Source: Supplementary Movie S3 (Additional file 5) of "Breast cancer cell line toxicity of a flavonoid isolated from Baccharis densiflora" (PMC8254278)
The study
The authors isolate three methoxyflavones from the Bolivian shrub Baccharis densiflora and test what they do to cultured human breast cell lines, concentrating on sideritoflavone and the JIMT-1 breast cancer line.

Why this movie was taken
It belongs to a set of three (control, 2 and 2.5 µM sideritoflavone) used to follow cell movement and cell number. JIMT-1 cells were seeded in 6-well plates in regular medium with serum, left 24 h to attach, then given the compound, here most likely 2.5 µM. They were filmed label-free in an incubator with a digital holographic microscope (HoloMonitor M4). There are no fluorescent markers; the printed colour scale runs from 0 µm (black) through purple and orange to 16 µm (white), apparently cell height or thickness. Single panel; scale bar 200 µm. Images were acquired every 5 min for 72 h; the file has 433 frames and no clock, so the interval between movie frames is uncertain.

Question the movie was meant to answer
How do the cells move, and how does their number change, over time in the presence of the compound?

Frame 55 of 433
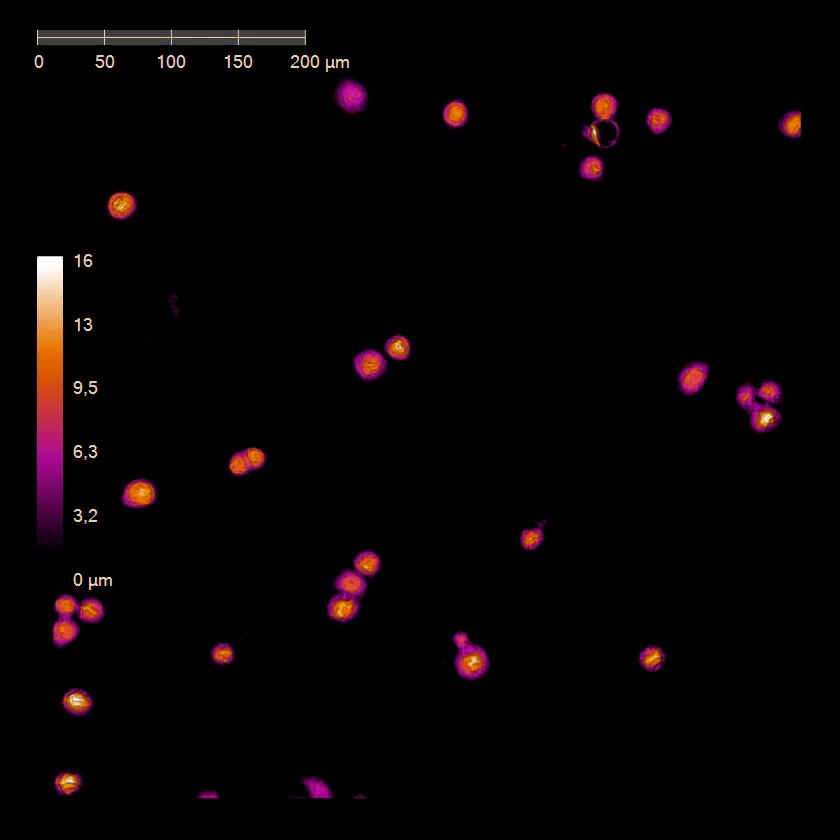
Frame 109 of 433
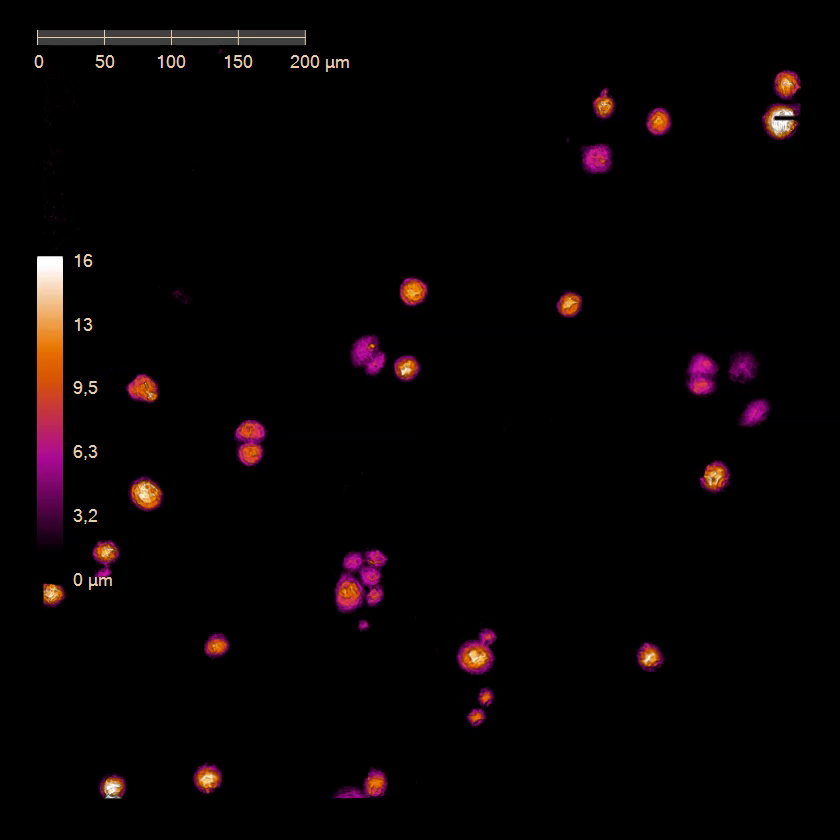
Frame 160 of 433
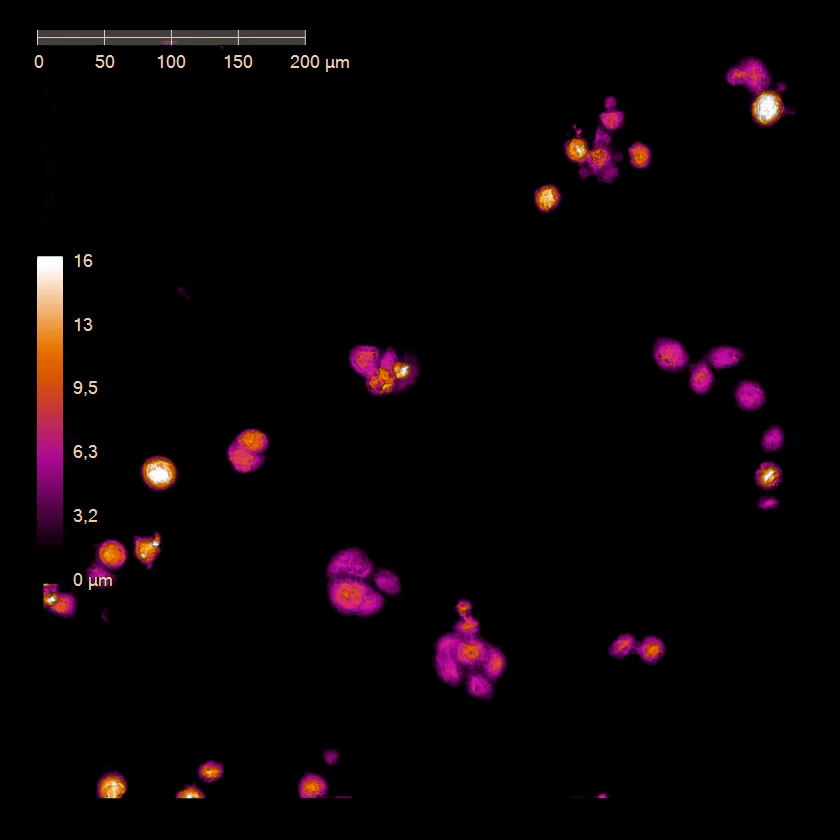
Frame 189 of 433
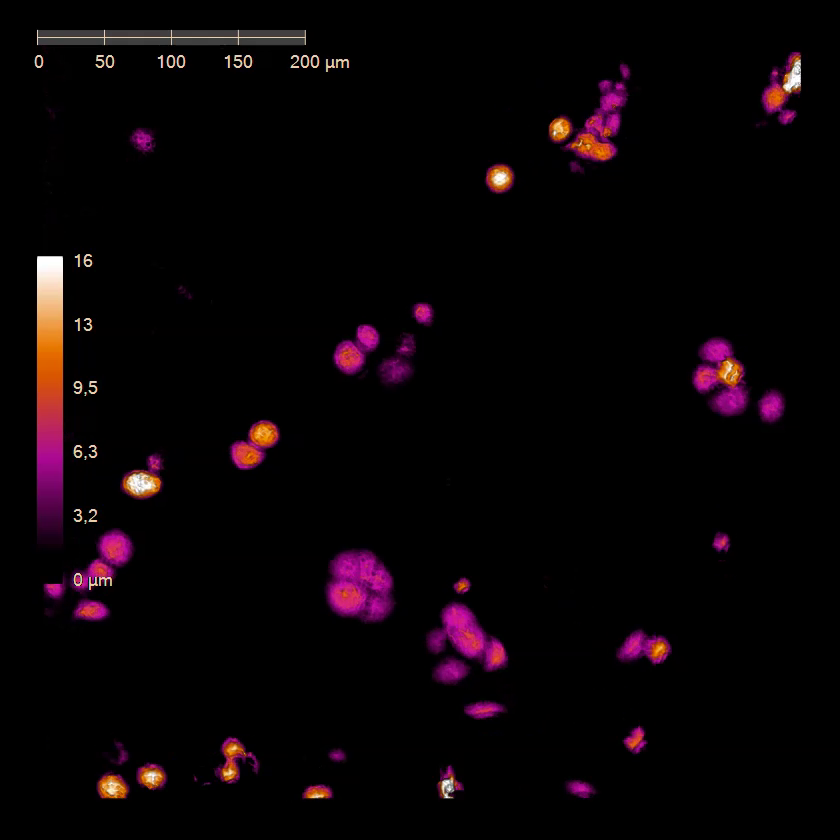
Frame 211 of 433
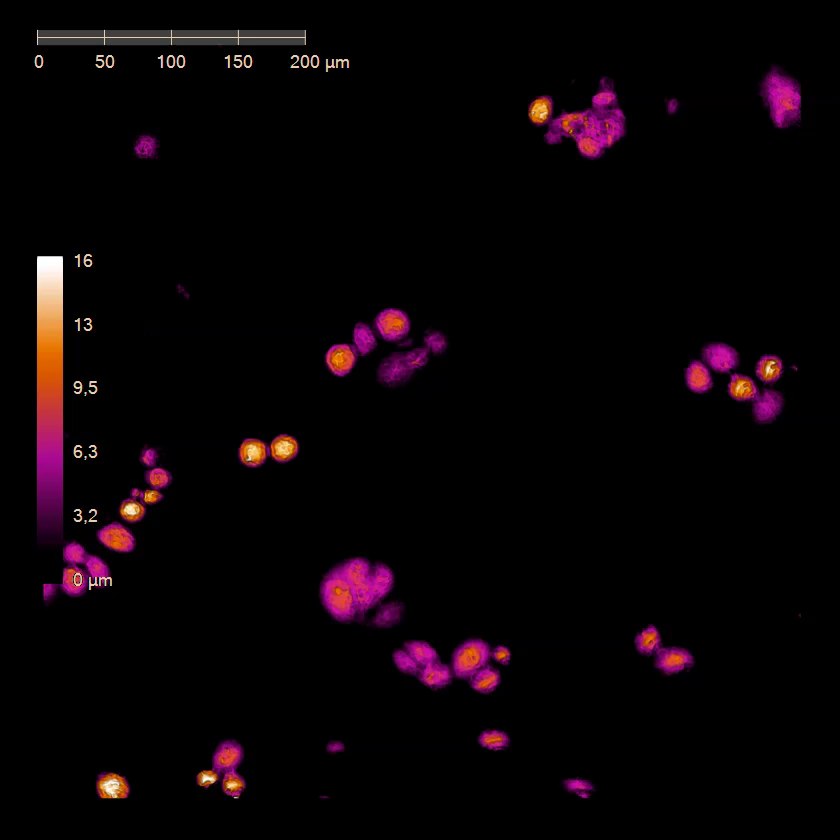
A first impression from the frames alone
Successive divisions in one lineage appear to get worse. Seen: in the left lineage the first division gives two similar daughters (25–38). The next rounding lasts about 25–50 frames and ends in unequal bodies and fragments (198–235). The third is still undivided at the end, at least 57 frames after it began, although one cell partly respread on the way. In the lower-central island, two cells split at 87–99, but the later balls (247 onward) give no clean pairs. Inference: the effect may need a previous cell cycle in the compound, for example through replication damage, centrosome or ploidy errors, or slow accumulation. This would also fit early growth followed by the plateau at about frames 181–361. Only two lineages support it, and culture ageing could do the same.

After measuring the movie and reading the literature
Some treated cells divide more slowly second time
In 3 of 4 family lines followed at the higher dose of a plant flavone, breast cancer cells stayed round longer before their second filmed division than before their first, but about 5 of 12 first divisions also went wrong, so a cycle already spent in the compound is not shown to be the cause.

What goes against the finding comes first. The idea that a previous cycle in the compound is needed cannot be tested here, because generation and clock time run together; it needs staggered addition or washout. About 5 of 12 first-observed divisions at 2.5 uM were already abnormal: a giant ball bursting at frame 204, a bottom ball breaking up at 129, and three upper-centre events between 91 and 133. At 2 uM a three-body split occurs at about 25, and a pair with no previous filmed division stays round for about 90 frames. Automated tall-cell tracks show no steady lengthening over time at 2.5 uM. Second divisions were abnormal in about 4 of 5, which does not separate from 5 of 12.

The left lineage is real. Its first cell was round at frame 1 and split evenly at 35-36. The daughters rounded at about 192 and left at 225-229 with blebs and small bodies. One descendant was still round after 61 frames. Outcome worsens; first and second rounding durations (at least 34, about 35) do not differ measurably.

Longer second rounding appears in the other three lineages. Island cells go from 26-29 frames to at least 40-60, with outcome hidden by a clump, although a giant cell there took only about 14. In the right group 9-33 becomes 62-67, still giving two bodies, with ancestry inferred from sparse sampling. At lower right 11 becomes 87, ending in break-up. One 2 uM lineage goes from 9 to 27 and more than 50.

Small control cells round for only a few frames and still divide in pairs late; one giant control cell split three ways and rejoined. Tracks of at least 40 frames number 47/294, 89/435 and 14/448 at 2.5 uM, 2 uM and control, with unequal display scales and debris included.

My reading is a general mitotic delay from the first mitosis, modified by exposure and cell size, with bad exits feeding forward. Two short first roundings at 2.5 uM, one of them at 100-111, weaken a pure exposure rule. Rounding, splitting and durations are seen; spindle arrest, ploidy, DNA damage and target are untested.

The paper plots the plateau, G2 rise and gamma-H2AX but, in the text read, not division in the movies. The nearest opened paper, PMC2851613, shows lineages going wrong under replication stress. What remains new is a small case in another cell line and compound.

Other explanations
1. Generation-dependent damage (the reader's view). About 20% as main cause. For: longer second rounding in 3 of 4 lineages (2.5 uM) and 1 of 1 (2 uM); short clean first division at ~100-111 followed by an ~87-frame failure in the same line; raised gamma-H2AX in the paper. Against: about 5 of 12 first-observed events abnormal; left lineage not longer; second division in the right group still gives two bodies.
2. Pre-existing size/ploidy. About 15% as main cause. For: two giant treated balls and a giant control cell (269-281) divide into many parts. Against: a large control cell at 83-97 divides cleanly; small lower-right cells fail second time. Ploidy not measured.
3. Ageing, crowding or display artefact. About 5%. For: overlap and drifting cells hide outcomes, control scale differs. Against: control small cells divide in pairs at 240-300 at higher density.
4. Poorly attached or dying floaters read as mitosis. About 5% for the whole pattern, more for individual drifting balls. Against: many balls cleave and respread.

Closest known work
Nearest: PMC2851613 (opened in passages), HeLa lineages filmed in low hydroxyurea: abnormal events became frequent from 24 h, multipolar mitoses were common and 10 of 27 followed multinuclear products reached the next mitosis. Same: lineages going wrong with time in a compound. Differs: drug, line, chromatin marker, far larger counts. PMC10257419 (opened in passages): tetraploid HAP1 cells average 490 min in mitosis in 10 nM paclitaxel against 91 in diploids, and become multipolar; fits the size/ploidy idea, with ploidy controlled. PMC6721694, PMC3208627, PMC6274067: abstracts only. Left as new: only that this happens in JIMT-1 with sideritoflavone, and the longer second rounding in 3 of 4 plus 1 lineages. 'Sideritoflavone' returned only the source paper. Beutler et al., cited by the source for cytotoxicity, was not read, so a tubulin mechanism is an untested lead.

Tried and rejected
The first crop of the left lineage missed the cells, redone; a crop for its third rounding also missed, redone in checks. The height calibration first failed because the colour bar was mislocated, then worked. Tall-cell tracking cannot score outcome or generation and found no steady rise with time at 2.5 uM. The brightness count was rejected for treated-versus-control comparison because the display scales differ. One 2 uM region was too clumped to score. Dense clusters at upper right and left edge were not scored, so the counts are not a census. Blinded rescoring was not done.

